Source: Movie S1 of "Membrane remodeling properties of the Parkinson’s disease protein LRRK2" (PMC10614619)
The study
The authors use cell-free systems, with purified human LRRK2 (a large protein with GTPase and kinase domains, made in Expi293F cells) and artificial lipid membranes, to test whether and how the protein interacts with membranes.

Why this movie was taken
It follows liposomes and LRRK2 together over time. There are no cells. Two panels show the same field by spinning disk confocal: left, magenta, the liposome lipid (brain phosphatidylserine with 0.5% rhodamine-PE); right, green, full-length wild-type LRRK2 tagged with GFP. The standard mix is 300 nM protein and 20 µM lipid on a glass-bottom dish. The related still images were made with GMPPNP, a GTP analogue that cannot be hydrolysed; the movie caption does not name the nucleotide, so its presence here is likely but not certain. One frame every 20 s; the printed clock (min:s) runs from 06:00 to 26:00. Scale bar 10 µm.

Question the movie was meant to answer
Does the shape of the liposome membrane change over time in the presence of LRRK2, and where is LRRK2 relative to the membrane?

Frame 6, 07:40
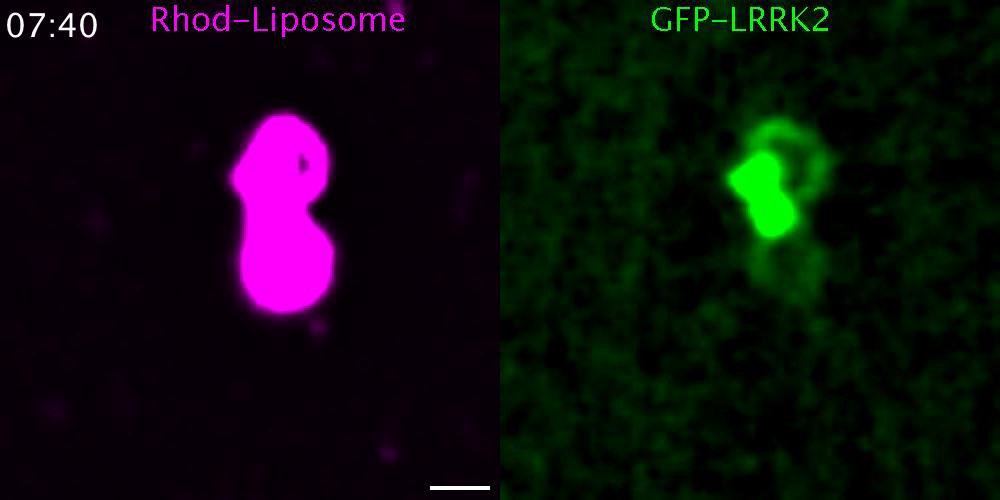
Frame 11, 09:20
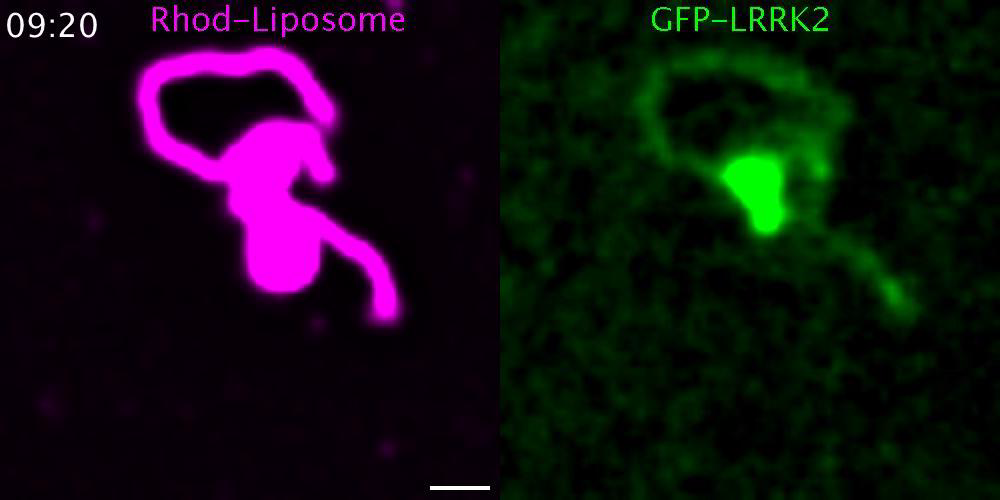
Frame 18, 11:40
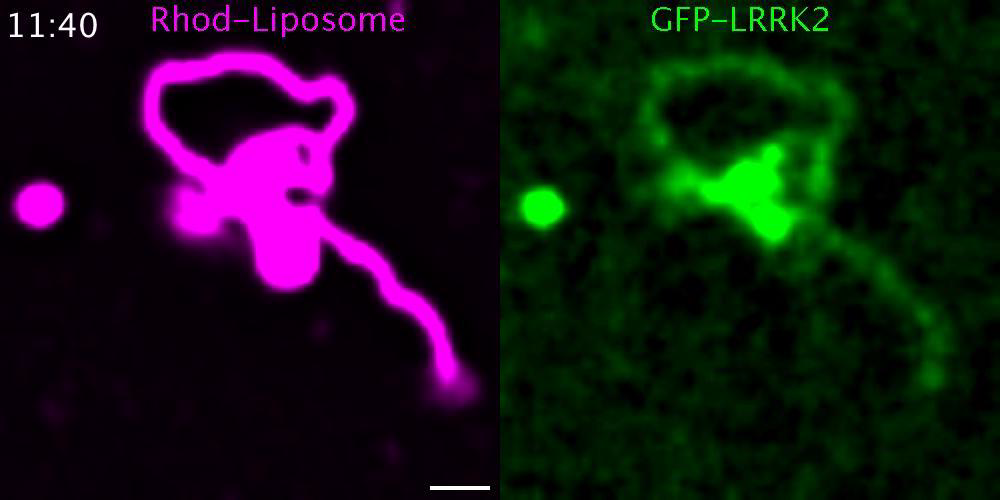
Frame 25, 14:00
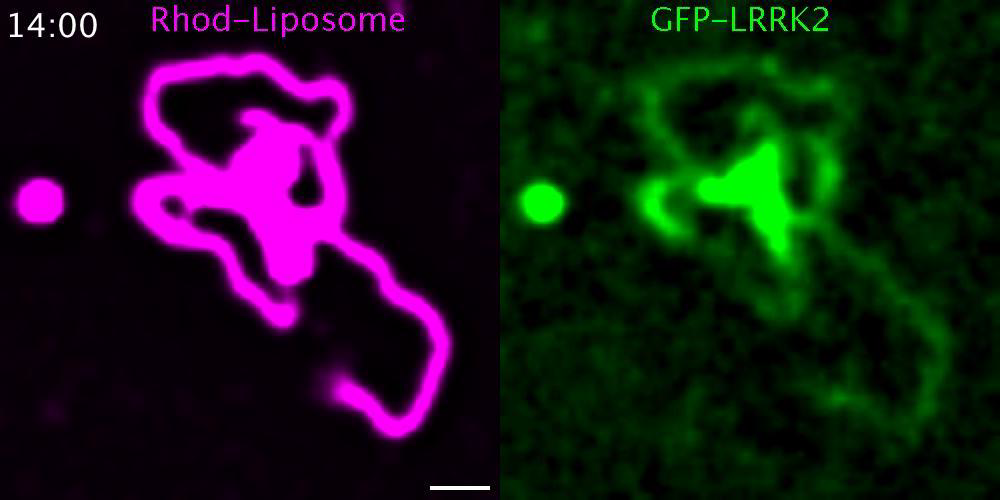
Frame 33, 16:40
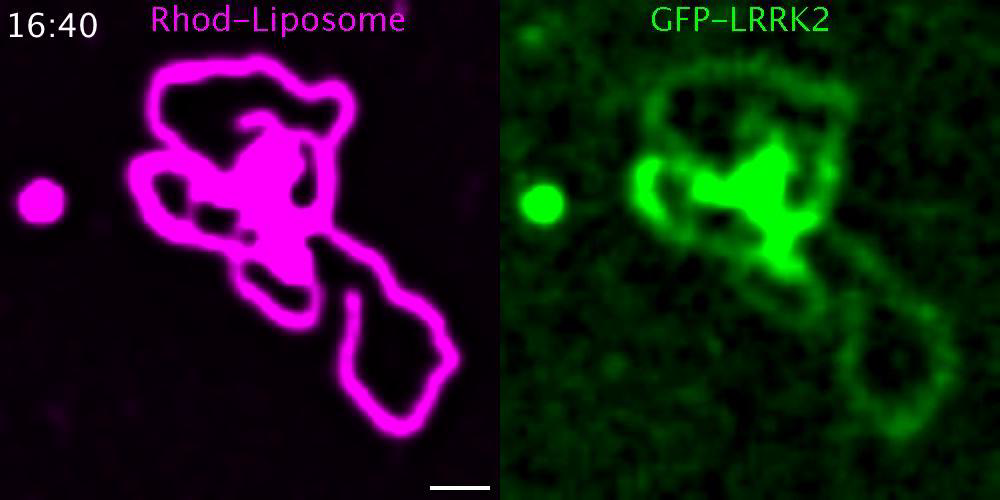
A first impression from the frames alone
The tubules seem to draw membrane from the LRRK2-poor lobe, while the LRRK2-dense region is kept and enlarges. Seen: the lower lobe is lipid-bright but LRRK2-dim after opening, and it narrows from about 16 to 8.5 µm as tubules lengthen. The dense LRRK2 pool at the waist is not consumed; it grows and tapers into the shrinking lobe from about 14:00. Inference: densely covered membrane may be immobile or crosslinked and act as an anchor, while sparsely covered membrane supplies tubes. If so, the amount of LRRK2 would not simply predict where membrane is converted to tubules. Lipid saturation hides how much membrane each region holds.

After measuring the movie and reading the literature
LRRK2-poor liposome lobe shrinks, then fills
In one liposome that opened and sprouted tubes, a lobe carrying little of the Parkinson's protein LRRK2 shrank and was then covered by it, but the tubes kept growing after the lobe stopped narrowing, so it is not shown that the lobe supplied them.

What cannot be tested comes first. Whether the lobe gives its membrane to the tubules needs lipid amounts per region, and lobe and pool are both clipped in the lipid channel. Whether the LRRK2-dense clump is an anchor needs bleaching of that clump. Neither exists, and there is no other movie. Everything below about lobe and pool is one liposome.

The description holds. The liposome opens between 07:00 and 07:20; its lipid footprint grows 1.6-fold while the GFP-saturated area falls by 40%, and to half by 08:40. A second liposome opens in the same way, 2 of 2 openings, but too late and too near the edge to follow. The lower lobe is then lipid-bright and LRRK2-dim: its GFP is below tubule GFP in 16 of 16 frames, about a third of it. An edge measure matched for lipid agrees in 17 of 17 frames, though its 10-fold contrast is inflated; against the coated liposome before opening it is about 6-fold. The lobe narrows from 95 to 49 px, and the bright pool doubles from 08:40 to 15:20 without a rise in tubule GFP. Between 13:20 and 15:20 LRRK2 fills the lobe to its tip.

The explanation is weaker than the picture. If the lobe fed the tubules, its loss might follow their gain; it does not, frame to frame or in blocks of two to four frames. Breakpoints put the end of narrowing at frame 25, of LRRK2 advance at 29 and of tubule growth at 32, and about 42 µm of tubule is added from frame 26 to 30. So the lobe is at most one source. A change in three dimensions, or LRRK2 spreading over and compacting the lobe, remains open.

The anchor idea gains nothing: on tubules LRRK2 is immobile while lipid beneath recovers in seconds (Fig. S2C), and the pool may simply be stacked membrane. Nor does the movie show that LRRK2 amount fails to predict tubules, since tubules carry more LRRK2 signal than the lobe, as the curvature preference in Figs. 4C and 5 would lead one to expect. Distances in micrometres are doubtful, because tubules measure 3 µm wide by the printed bar.

The paper prints these frames in Fig. 2E without describing the lobe. A flat reservoir joined to protein-enriched tubes is known for other proteins. What is left as new is a description in one liposome, worth an unsaturated z-stack but not a claim of mechanism.

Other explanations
(a) The LRRK2-rich region spreads over and compacts the lobe, converting rather than draining it, about 25%. For: front advances 18 px f20-26 and 17 px f26-30 until the lobe is covered. Against: most narrowing (95 to 59 px, f6-20) precedes this, with the front at y222-238.
(b) 3D effect: lobe deflates, sinks or rotates and the pool tips over it, about 30%. For: single plane, visible out-of-focus tubules, and the null coupling. Against: lobe lipid stays clipped, and a purely focal loss would be expected to dim lipid as well as GFP.
(c) Anchor as proposed by the first reader, about 5-10%. Pool mobility was never measured; on tubules LRRK2 is immobile while lipid is mobile, so immobile protein need not hold lipid.
(d) The pool is bright because membrane is stacked, not because it is richer in LRRK2 per lipid; compatible with the others. Late edge GFP/lipid is 0.24-0.42 at the filled lobe/pool edge and 0.24-0.41 on the lower-right tubule.
(e) Display gain or bleaching: rejected for f9-30; not excluded for part of the later pool growth and tubule thinning.

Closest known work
Nearest: PMC10614619 (source; opened): the same movie, curvature sorting, immobile coat over mobile lipid; it does not describe the lobe or pool. Nearest independent: PMC4634128 (Prévost 2015; passages opened): a near-flat GUV reservoir connected to a protein-enriched tube (up to ~20-fold), with dense and poor phases along tubes; differs in I-BAR protein and pulled tubes. PMC5576516 (Simunovic 2017; passages opened): endophilin and centaurin tubulate GUVs, and scaffolds hinder lipid flow when tubes are pulled; differs in protein and geometry. PMC4750063 (search abstract only, not opened): simulated tubulation and protein density. Left as new: only the description, in 1 liposome, that an LRRK2-poor lobe narrows and is later filled. Not found in the 10 searches, which is a limited search.

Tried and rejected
My first claim that lobe arrest, front arrival and tubule plateau coincide: withdrawn after breakpoint fits placed them at f20-25, f29 and f32. Coupling of lobe loss to tubule gain at 1- to 4-frame scales: null, block estimates negative. Edge ratio as a 10-fold difference: withdrawn, because the bright pre-opening lower half reads only 0.12-0.15. Lipid budget: impossible, clipping and doubtful scale bar. Body-mask lobe area and width after f24: neighbouring tubules merge, so merged widths were excluded. Gain drift as cause of pool growth: rejected for f9-30 only.

